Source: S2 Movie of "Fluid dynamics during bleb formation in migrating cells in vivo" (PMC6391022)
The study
The authors image primordial germ cells (PGCs) inside living zebrafish embryos, and measure cell shape, cell volume and cytoplasmic flow over time, to ask where the material that fills a bleb (a rounded membrane protrusion) comes from.

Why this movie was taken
It is a comparison for cells with normal Rho kinase. The embryo was injected at the one-cell stage with mRNA encoding a dominant negative form of Rho kinase (DN-ROK), with the nanos3 3'UTR. For the volume measurements, PGCs carry mCherry on the plasma membrane and GFP in the cytoplasm, and both signals are used to build the 3D surface; embryos were about 12 hours old (assumed to apply here too). The single panel shows a 3D reconstruction of one PGC, drawn as a grey mesh. The stacks come from a spinning-disk confocal microscope (13 slices, 2 µm apart, one stack every 5 s). The movie has 13 frames; the printed clock runs from 00:00 to 01:00, read as min:s. Scale bar 5 µm.

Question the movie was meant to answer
How do the shape and volume of a PGC expressing DN-ROK behave over one minute?

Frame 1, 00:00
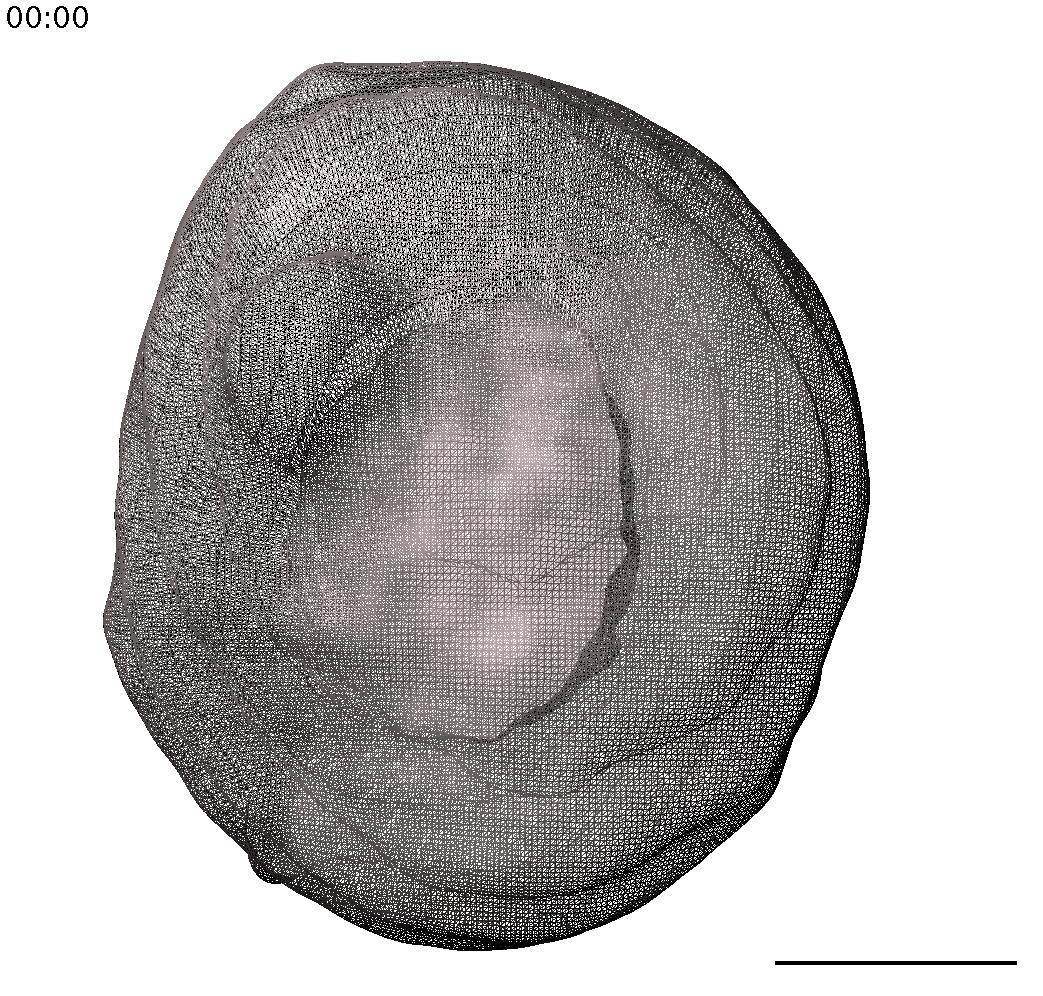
A zebrafish primordial germ cell normally migrates by blebbing. Rho kinase activates myosin II, the contracting actin cortex pressurises the cytoplasm, and where the membrane detaches from the cortex or the cortex gives way, cytoplasm pushes the membrane out as a rounded bleb. New cortex then assembles under the bleb membrane and can pull it back. The bleb could be filled by cytoplasm redistributed within a cell of constant volume, or partly by water entering from outside, which would make the cell swell. Here dominant negative Rho kinase should weaken contractility and so remove the main drive for blebbing; the nanos3 3'UTR largely restricts its expression to germ cells. The cell therefore shows how shape and volume behave without strong contraction, including how much the measurement itself fluctuates.

At the start, the cell is a compact, slightly elongated body, about 16 by 18 µm, with no large bleb and no obvious leading edge. Its outline has only blunt corners and one small bump, probably slight surface relief or contact with neighbours, though a single time point cannot exclude a starting protrusion. The terraces and flat cap probably come from the 2 µm slice spacing, and the mesh says nothing about internal flow or myosin activity.

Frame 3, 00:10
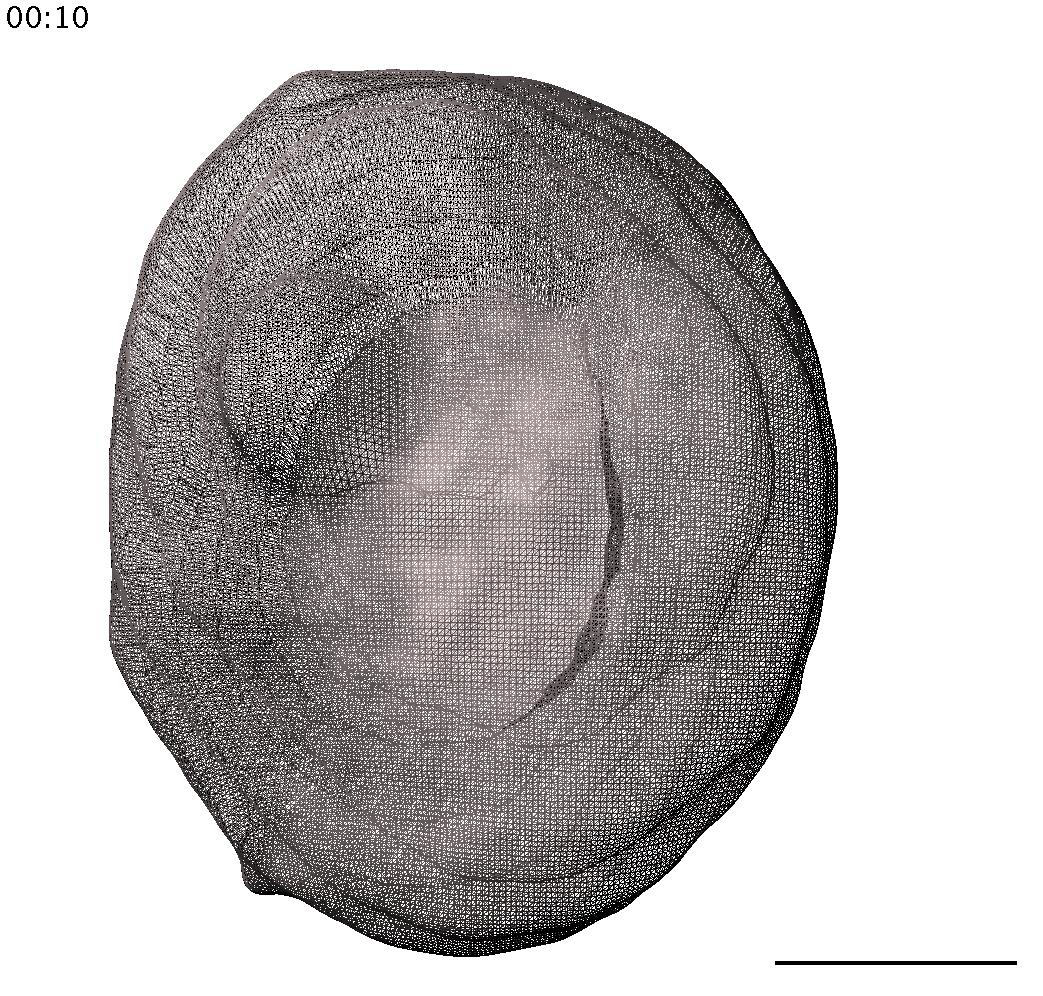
The cell makes no bleb over these ten seconds, as expected if dominant negative Rho kinase has lowered cortical contraction and so the pressure that drives blebbing. In the study's movie of a blebbing PGC, a bleb advances the cell edge by nearly 6 µm in ten seconds; here no part of the outline moves out by more than about 0.5 µm. The small bump stands out slightly more but stays in place and does not inflate, which argues against the starting protrusion left open earlier.

The surface is still not frozen. One flank draws in by a little over half a micrometre, blunt corners on both sides flatten, and the cell narrows from about 16 to 15 µm while its length holds near 18.5 µm. Residual cortical tension or pushing by neighbouring cells could cause this, and small differences in tracing the surface may contribute. The narrower outline does not establish volume loss, because cytoplasm may have shifted along the viewing axis. The opposite flank edges out by up to 0.4 µm toward the far end, but the whole cell shifts that way by about 0.3 µm, so this looks like drift more than cytoplasm flowing into a protrusion.

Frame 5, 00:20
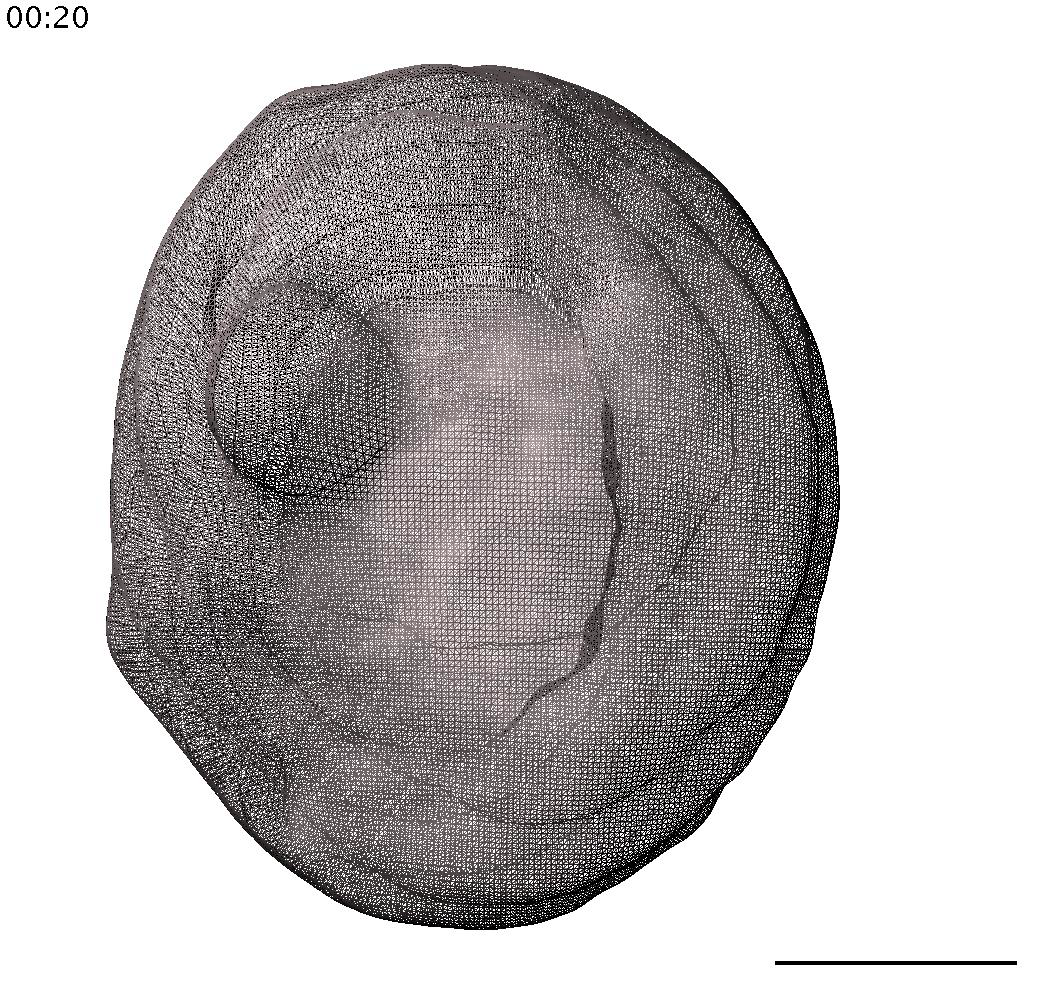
The germ cell loses its only small protrusion and still produces no bleb at its outline. The bump briefly becomes a rounded knob about 1 µm across at 00:15, and by 00:20 the surface there is smooth. If it was real membrane, it was probably a tiny fold or abortive protrusion that residual cortical or membrane tension pulled flat. Disappearance within 5 s, one stack interval, could equally mean that a scrap of signal was traced into the surface and then dropped. Either way, its volume is negligible next to the cell's, and the earlier idea of stable surface relief no longer fits.

The nearby end draws in by about half a micrometre, so the cell shortens to just under 18 µm while its width stays near 15 µm. The blunt flank corner persists without extending. A rounded feature near the cap becomes better defined, but the view cannot separate a local bulge from a hollow or coarse slicing, so neither cytoplasmic redistribution nor volume change can be inferred.

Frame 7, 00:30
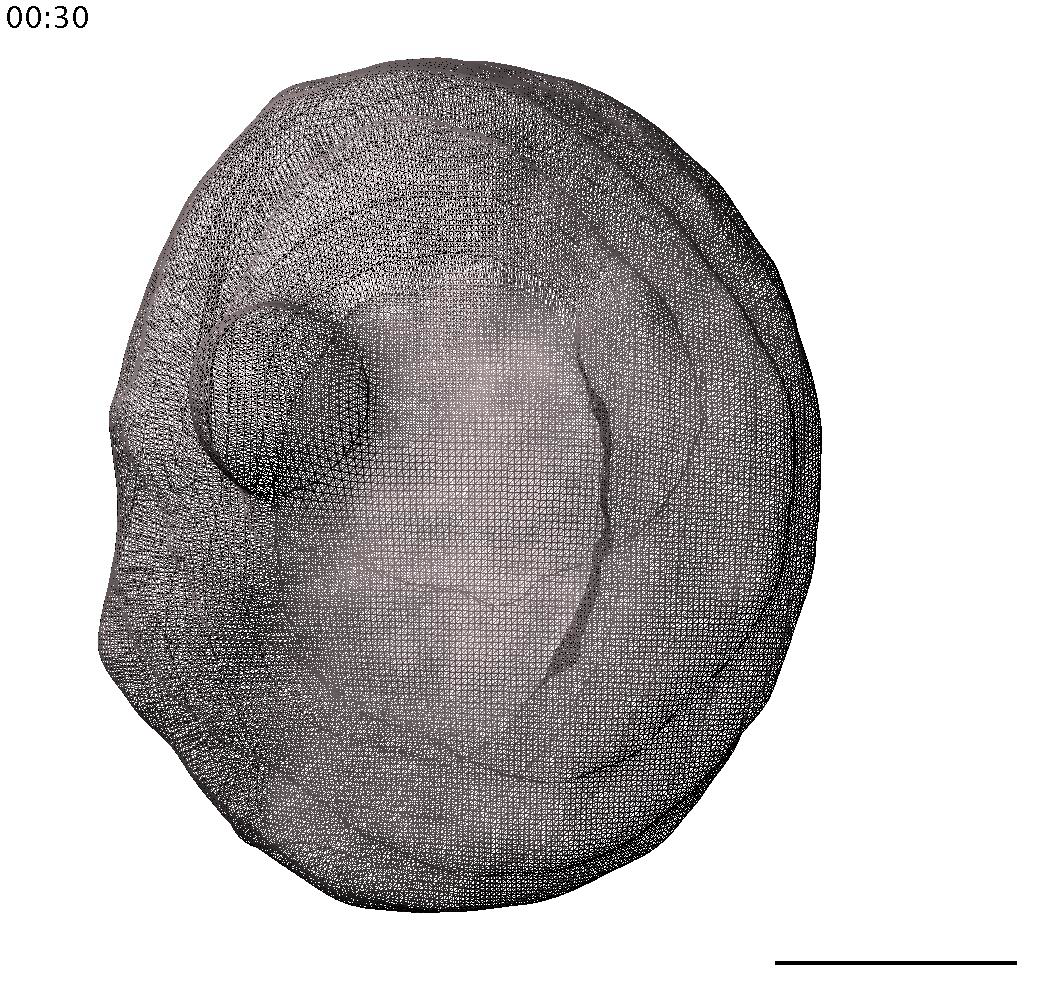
The germ cell still fails to produce a sustained bleb, although the knob returns. At 00:25 it is again about 1 µm across, in practically the same place between the blunt flank corner and the near end where it vanished at 00:20, and by 00:30 only a low nub remains. Return to one site points to a lasting local feature more than to unrelated events. The membrane there could be a weakly attached patch or small fold that lifts without enough pressure to inflate it, or a scrap of neighbouring signal could be intermittently traced into the surface. Even as real membrane, it would hold well under a thousandth of the cell's volume.

The flank beside the blunt corner changes from nearly straight to shallowly concave, by about 0.3 µm, mostly after 00:25. A pressing neighbour or weak residual contraction could cause this. The opposite flank and the near end move in by 0.3 to 0.4 µm while the other sides edge outward by only 0.1 to 0.2 µm, so a drift of about 0.2 µm accompanies an outline that loses about 2% of its area. At about 15 by 17.7 µm it shows no sign of swelling, though depth remains unmeasured and volume loss cannot be inferred. The rounded feature near the cap narrows slightly and remains ambiguous.

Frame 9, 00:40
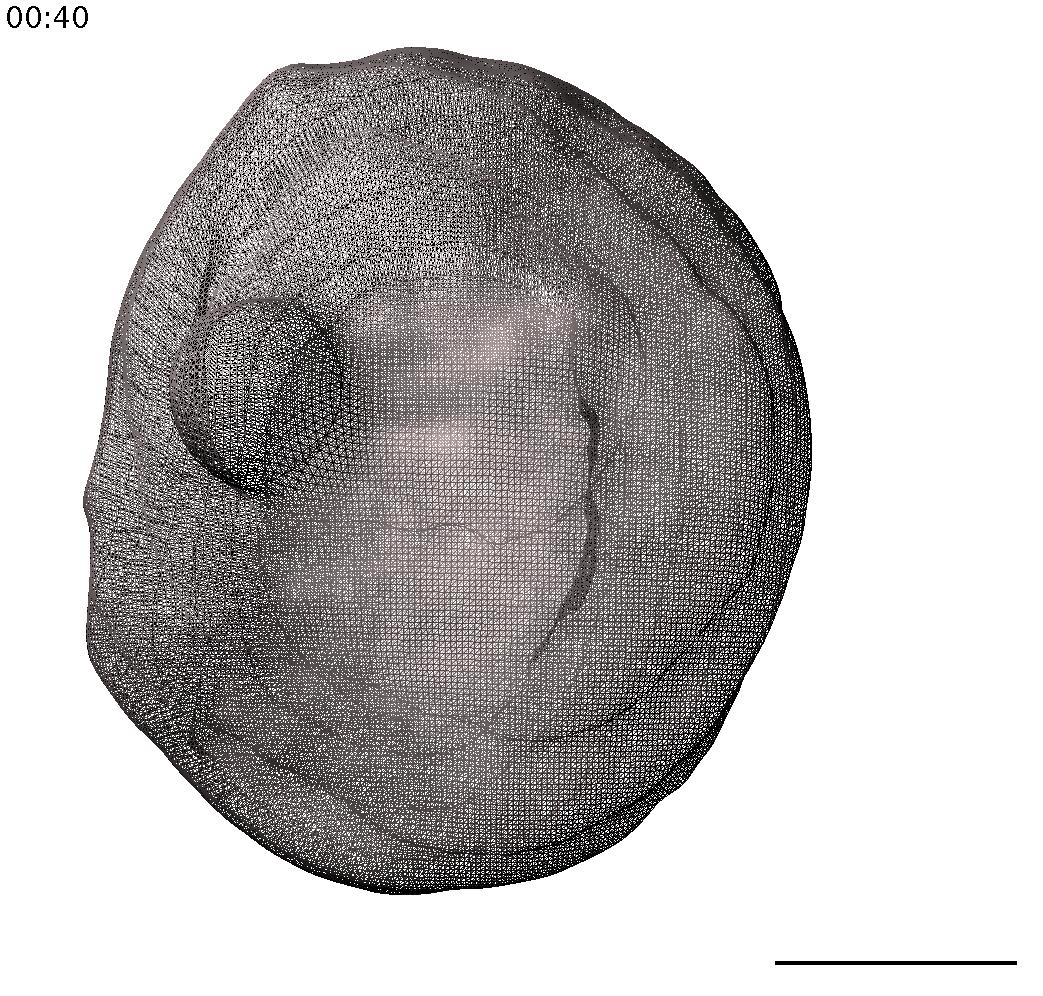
The germ cell still forms no bleb, and its surface relaxes about as readily as it indents. The shallow hollow beside the blunt corner straightens by 00:35 and has filled by 00:40, moving out up to 0.4 µm more than the neighbouring flank. This recovery argues against a steadily strengthening local contraction. A neighbour easing its pressure, or slight slackening of residual cortical tension, could explain it. The tiny point now on that flank is too small and new to call a protrusion.

The far end gains a sharper corner beside a shallow dip, but no rounded front follows. The whole cell shifts about 0.4 µm: the opposite flank and near end move in by up to 0.6 to 0.7 µm where they meet, while the blunt-corner flank and far end move out. That is too little to distinguish migration from tissue or sample movement. The rounded feature, about 3.5 µm across, moves slightly toward the flank without growing, so even if it is a bulge, it does not behave like an inflating bleb. The outline stays near 15 by 17.5 µm and loses only about 1% of its area over these ten seconds, which agrees with stable volume now but cannot establish it without depth.

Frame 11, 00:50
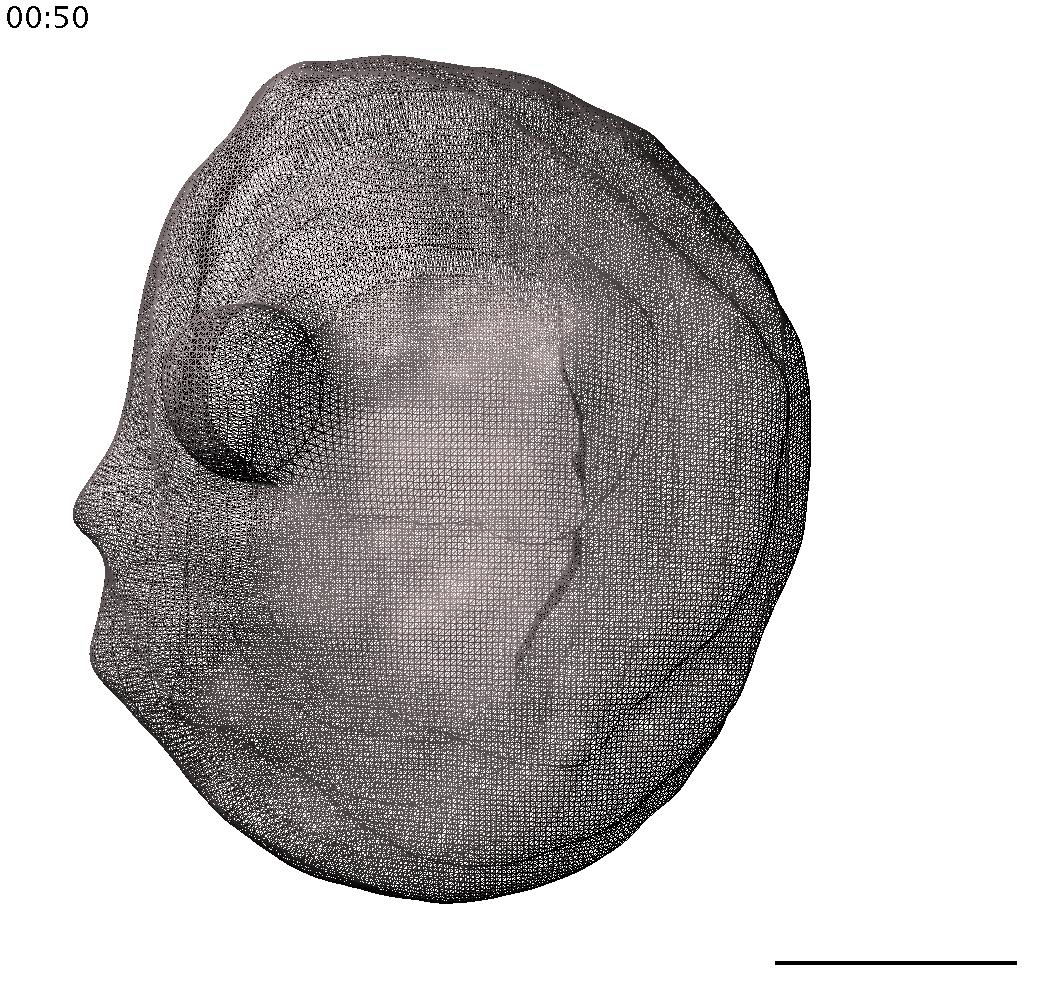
The germ cell pushes out its clearest protrusion so far, but it stays tiny and starts to withdraw within seconds. The point noted on the flank at 00:40 was probably its beginning: by 00:45 it is a narrow, slightly hooked spike reaching about 0.8 µm farther out, and by 00:50 its tip has pulled back about 0.6 µm and become a blunter, broader-based cone. It appears in consecutive stacks and stands out farther than the knob did, so it is less likely to be a tracing error, although the earlier bump also lasted several stacks.

The pointed shape suggests a small actin-driven spike or membrane tugged by a neighbour more than pressure inflating a bleb, though a failed bleb remains possible. In other work, PGCs with Rho kinase blocked can still build actin brushes (PMC8260996), so actin assembly need not stop when contraction is weak. The adjoining flank draws in by about 0.5 µm, mostly after 00:45, so flank retreat alone did not create the spike. Residual contraction or neighbour pressure could cause that retreat.

The spike holds well under 0.1% of the cell's volume. The opposite flank barely moves and the rounded feature narrows slightly, giving no sign of swelling, with depth unmeasured.

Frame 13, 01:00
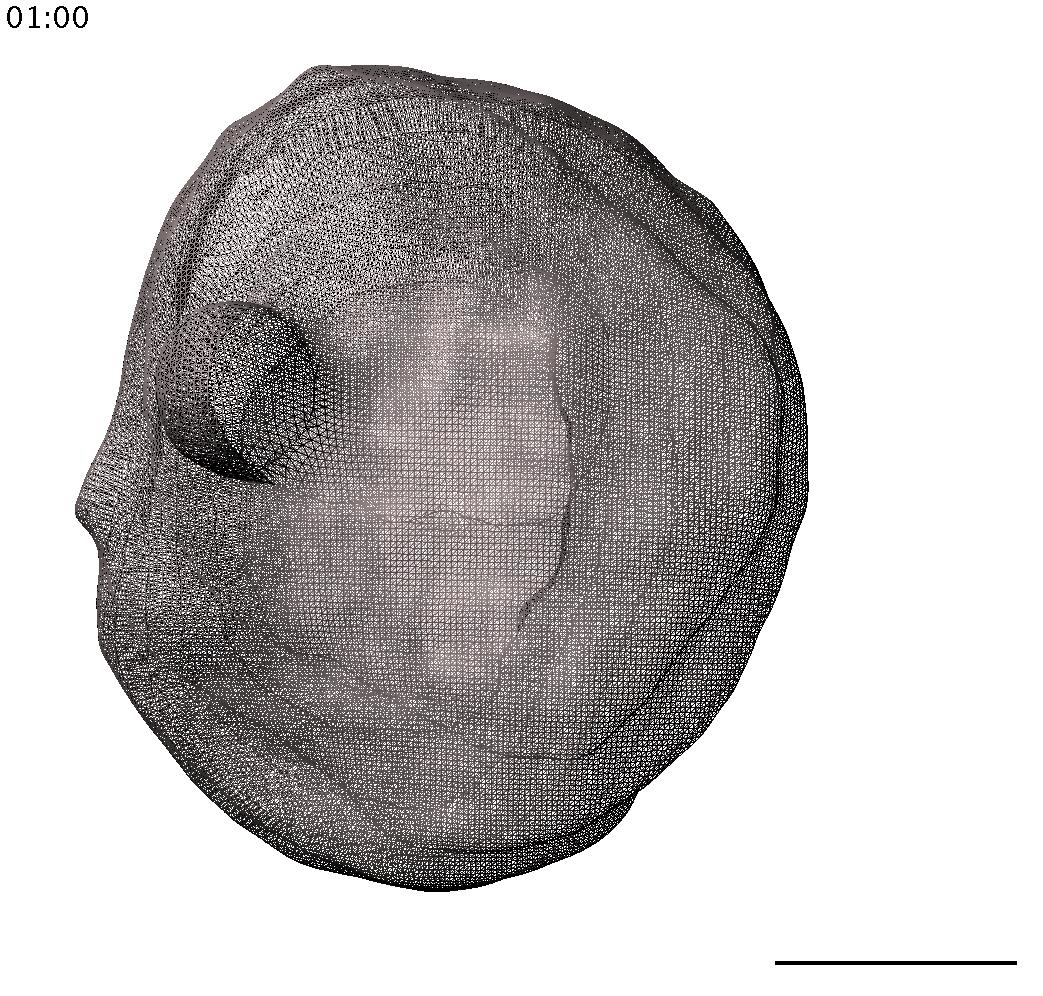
The germ cell ends the minute without inflating a bleb at its outline, as expected if dominant negative Rho kinase keeps cortical contraction too weak to drive one. The spike's tip stays put. The flank on its far-end side moves out by about 0.2 µm, mostly before 00:55, and the hollow between spike and blunt corner fills by only about 0.1 µm, so the spike is being slightly absorbed into the flank more than retracted. That partial recovery fits a slack, compliant surface or easing pressure from a neighbour. The blunt corner flattens by drawing in, mostly after 00:55.

A corner near the near end at 00:55 becomes a low, rounded shoulder by 01:00, about 0.3 µm high. The membrane has not lifted outward there: the surface beside it, toward the opposite flank, has drawn in by about 0.5 µm over these ten seconds and the shoulder has retreated less. A local indentation or a surface-tracing difference fits better than a bleb starting.

Both ends draw in by 0.2 to 0.3 µm, leaving an outline near 15 by 17 µm with about 14% less area than at the start. The cell shows no swelling, but without depth this cannot separate volume loss from rounding along the viewing axis. One cell without a control here cannot prove the cause.

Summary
Zebrafish primordial germ cells normally bleb when Rho kinase-driven myosin contraction pressurises the cytoplasm and membrane is pushed out. Dominant negative Rho kinase should weaken that drive. Over this minute the cell stays compact, without inflating a large bleb at its visible outline or adopting a clear front and rear. From 00:00 to 00:20 one flank draws in and a micrometre-sized bump vanishes; it returns at the same site at 00:25 and fades to a nub by 00:30. A shallow flank hollow present at 00:30 has filled by 00:40, so the surface recovers from local indentation. A spike reaches about 0.8 µm out at 00:45, shortens by 00:50, and is slightly absorbed into the flank by 01:00. The whole cell drifts about 1 µm. Residual contraction, pressure from neighbours and surface-tracing error could each explain changes this small. The rounded feature near the cap stays ambiguous, so a protrusion along the viewing axis remains possible.

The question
Partly. Shape is answered fairly well: the cell keeps a rounded body with small, local, mostly transient deformations (compare 00:00, 00:30, 00:50 and 01:00), and no large bleb inflates at its outline. By contrast, in the study's movie of a blebbing PGC the edge advances nearly 6 µm in the first ten seconds. Volume is not answered. The outline goes from about 16 by 18 µm to 15 by 17 µm, and its area falls gradually by about 14%, so swelling is not evident. Outline area is a poor guide to volume, however: it also falls by nearly a fifth in the blebbing cell as that cell changes shape. Depth is unseen and no volume trace is shown, so constant volume and modest loss both remain possible. One cell per condition is consistent with Rho kinase driving blebbing, as other work supports (PMC9337749), but cannot prove it.

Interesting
1. The rounded feature, about 4 µm across at 00:20, narrows to just over 3 µm, shifts toward the flank and shows a side wall that widens from about 00:30. The wall could belong to a persistent stub facing the viewer, a hollow or a slicing step. Low confidence. Side views of the raw stack and an actin reporter would distinguish these.

2. The flank spike is pointed and lasts from 00:45 to 01:00. Actin-driven protrusion may continue when contractility is low, since PGCs with Rho kinase blocked still make actin brushes (PMC8260996), or a neighbour may be pulling on membrane. Moderate confidence that it is real, low on cause. LifeAct imaging with labelled neighbours, or Arp2/3 or formin inhibition, would test this.

3. The outline shrinks throughout the minute, whereas the flat cap shrinks by roughly a third up to about 00:25 and then changes little. The cell may be rounding up in depth, losing volume or drifting through the imaged stack. Low confidence. Finer, deeper stacks, with an inert volume dye and wild-type cells measured alongside, would separate these.

